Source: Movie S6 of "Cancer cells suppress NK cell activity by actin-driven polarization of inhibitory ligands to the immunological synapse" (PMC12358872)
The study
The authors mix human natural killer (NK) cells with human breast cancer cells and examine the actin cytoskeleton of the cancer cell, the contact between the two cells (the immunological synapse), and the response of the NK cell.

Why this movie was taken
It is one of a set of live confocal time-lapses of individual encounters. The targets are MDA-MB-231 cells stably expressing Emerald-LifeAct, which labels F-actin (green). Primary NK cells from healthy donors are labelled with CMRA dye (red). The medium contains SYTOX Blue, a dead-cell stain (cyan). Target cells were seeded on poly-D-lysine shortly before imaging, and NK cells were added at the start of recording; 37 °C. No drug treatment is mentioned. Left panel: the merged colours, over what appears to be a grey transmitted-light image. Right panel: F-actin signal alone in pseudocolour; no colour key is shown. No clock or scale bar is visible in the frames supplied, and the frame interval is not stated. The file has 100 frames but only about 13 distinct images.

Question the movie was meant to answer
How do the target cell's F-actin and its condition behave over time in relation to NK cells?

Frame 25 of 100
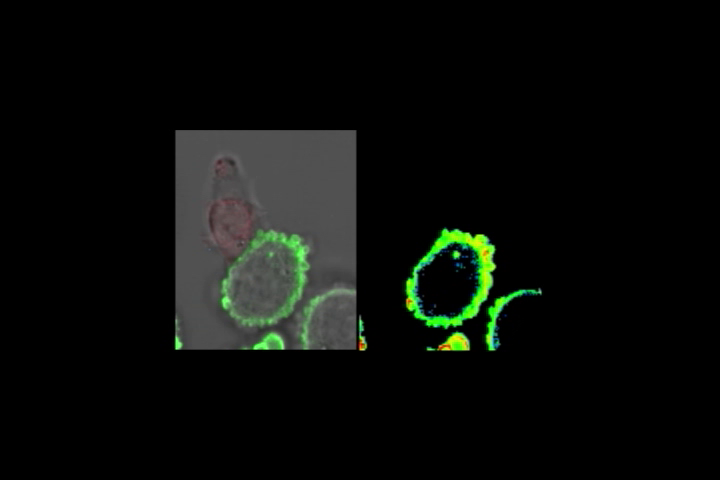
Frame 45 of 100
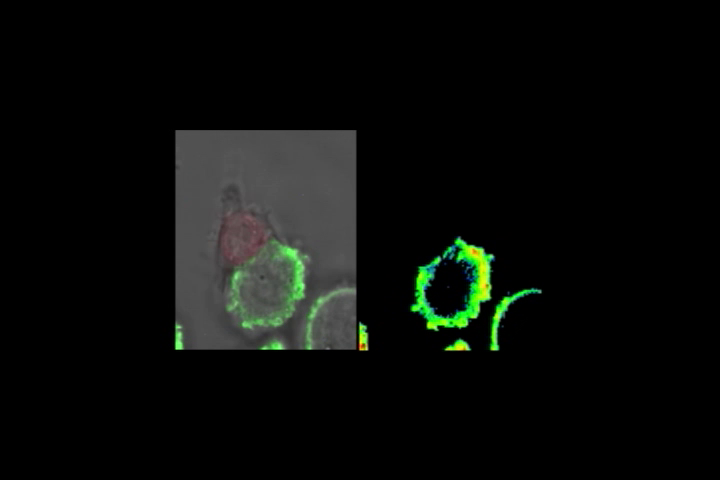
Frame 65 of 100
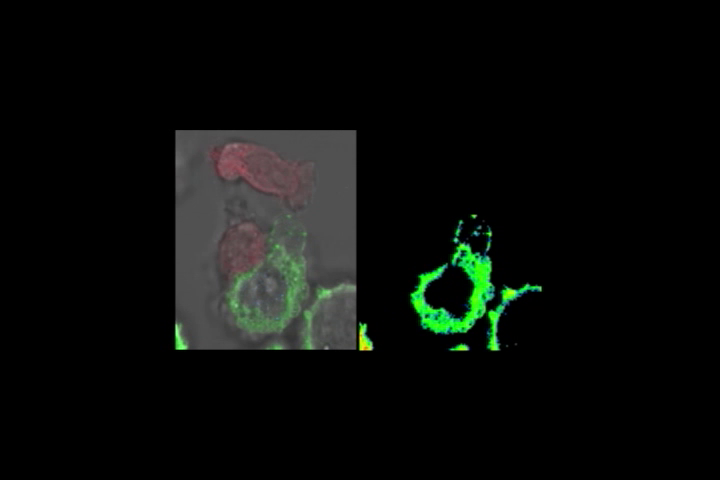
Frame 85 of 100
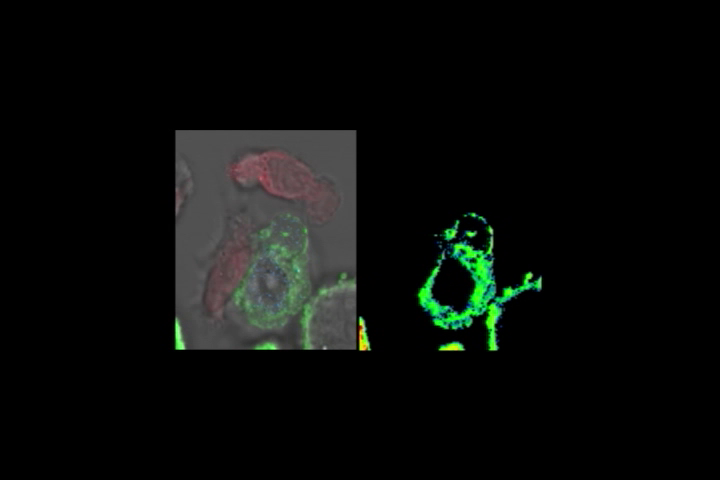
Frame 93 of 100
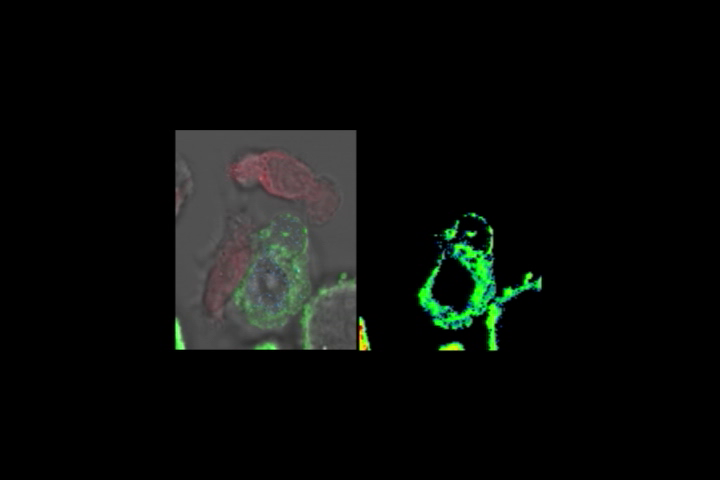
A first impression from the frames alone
LifeAct moves from a cortical rim into a porous cytoplasmic band, leaving only the nucleus dark. Through frame 25, and largely at frame 45, LifeAct is a rim and most of the cell interior falls below display threshold. At frames 65-85 the signal fills a broad, hole-riddled band, and the dark area is smaller, irregular and roughly matches the nucleus. LifeAct is known to bind G-actin as well as F-actin, so this may be probe and actin monomer released from a collapsing cortex, with the holes as vacuoles or swollen organelles (inference). The 'F-actin loss' would then be partly redistribution, and the band should not be read simply as polymer. Much of this small fusion protein stays inside while SYTOX Blue speckles appear, so the early leak may admit a small dye but hold back proteins; the dimming by frame 85 could be later probe leakage. The balloon stays LifeAct-poor inside, which argues against fully free mixing of probe into it.

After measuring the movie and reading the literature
Dying tumour cell's actin marker moves inward
In one breast cancer cell killed by a natural killer cell, the bright rim of actin marker was lost within about a minute while a dimmer band of marker filled the cell body around a dark nucleus; a second killed cell clearly showed the filling and a third only faintly, and what the inner marker is bound to was not tested.

First, what could not be tested: no photobleaching, phalloidin, z-stack or calcium record exists in these files, so neither the form of the inner probe nor the cause is established.

What is seen. The S6 target begins with LifeAct in a knobbly rim. The movie has six real images of one cell, timed 66 s apart by Fig. S1F. Between 3:19 and 4:26 the rim nearly halves, the next layer inward rises by half, and the inner-to-rim ratio goes from 0.35 to 0.95. The nucleus stays dark. The neighbour's rim stays sharp and a 6-pixel blur of the earlier image reaches only 0.64 (0.71 from frame 25), so global defocus is unlikely.

In that step, gains in interior and balloon match about 60% of the rim's loss; saturation makes this an upper-side figure. Against it, the summed interior signal only returns to its level before the cell shrank, and an earlier step lost 26% of signal along with 30% of area, with no inward gain. The dark area shrank mostly in that earlier step, and the holes are mostly a thresholded-panel feature.

Counting cells: the filled cytoplasm is clear in two of three killed targets (S6, S4) and faint in S5, where an earlier frame had nearly as much interior signal. In S4 the filling is at 5:32 in Fig. S1D, with blue visible by 24:23 and measured blue near baseline to frame 121. It thus clearly leads visible dye entry in one of three; in S6 band and blue specks appear in the same image. S4 also counts against simple transfer: its interior gains about three times what its rim loses. Its left neighbour, not visibly attacked, shows a similar filled cytoplasm, so the pattern alone does not mark death. Followed survivors in S1-S3 kept rims in six viewed frames each, unmeasured.

Mechanism is inference. Released monomer and probe, a change of section, and a calcium-driven reset of actin to internal membranes all remain. The reset matches in speed but normally reverses.

The source paper displays these images in Fig. S1D-F without describing the relocation. The nearest paper opened, Zhu 2021, already reports actin loss within two minutes of NK attack and dye entry 1 to 1.5 minutes later. What remains new is the nucleus-excluded filling, in two cells clearly, and its lead over dye in one.

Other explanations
1. Released monomer or free probe (first reader): about 40%. For: abrupt, grainy diffuse band. Against: nucleus stays dark; but living cells also have dim nuclei, so not decisive. Untested.
2. Cortex-to-interior switch with new filaments on internal membranes, as in the published calcium reset: about 25%. For: cortex-to-interior change within 60 s after calcium influx or membrane perforation (PMC5140269); thin line around the S4 nucleus later. Against: published reset reverses in minutes and these cells do not recover; the line may be squeezed cytoplasm or cortex; no calcium record.
3. Shrinkage, rounding, tilt or change of section, or a thickened still-filamentous cortex: about 30%. For: 30% area fall before the S6 step; S4 interior gain larger than rim loss. Against: area changes only 5% in the S6 step (4484 to 4272 px), while the ratio jumps; S4 area nearly constant (7526 to 7677 px).
4. Global defocus, bleaching or display threshold: about 5%. Against: neighbour's sharp rim, blur test, interior brightening.
Filament loss and probe leakage may add to any of these.

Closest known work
NEAREST, PMC8323222 (Zhu 2021; passages opened): primary NK cells on MCF7 with a Utrophin-GFP F-actin reporter; actin largely depolymerised within 2 min, dye entry generally 1-1.5 min later, large bleb preceding necrosis. Same: fast target-wide actin loss before leakage. Differs: probe and cell line; the passages read do not describe a nucleus-excluded cytoplasmic band or a signal budget.
PMC5140269 (Wales 2016; passages opened): calcium influx or membrane perforation shifts Lifeact from cortex to perinuclear/ER filaments within about 60 s, INF2-dependent. Same pattern and speed; differs in reversal and no immune attack.
PMC8323262 (commentary, passages opened): cortical actin and choice of death pathway only.
PMC8181408 (passages opened): same probe and dyes in leukaemia cells, one picture per 4 min; no such event in passages read.
PMC7717565 (listing only): LifeAct-F-actin structure. LifeAct binding monomer is established knowledge, not tested here.
LEFT AS NEW: the filled cytoplasm with dark nucleus, clear in 2 of 3 killed cells, and its lead over visible dye entry in 1.

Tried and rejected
Automatic masks leaked at S6 frame 65 and a closing mask left out its nucleus; frame-65 values from both discarded in favour of the hand-drawn hull. First S4/S5 masks were clipped or lost the nucleus; replaced by radial edges, where S4 is still cut at the left by its neighbour and late S5 masks catch debris. S5 is only a few grey levels above noise, so qualitative. S6 background noise at frames 65-85 was contaminated by a second NK cell and not used. Idea that transfer conserves total signal: fits S6 roughly, not S4, where interior gain exceeds rim loss.

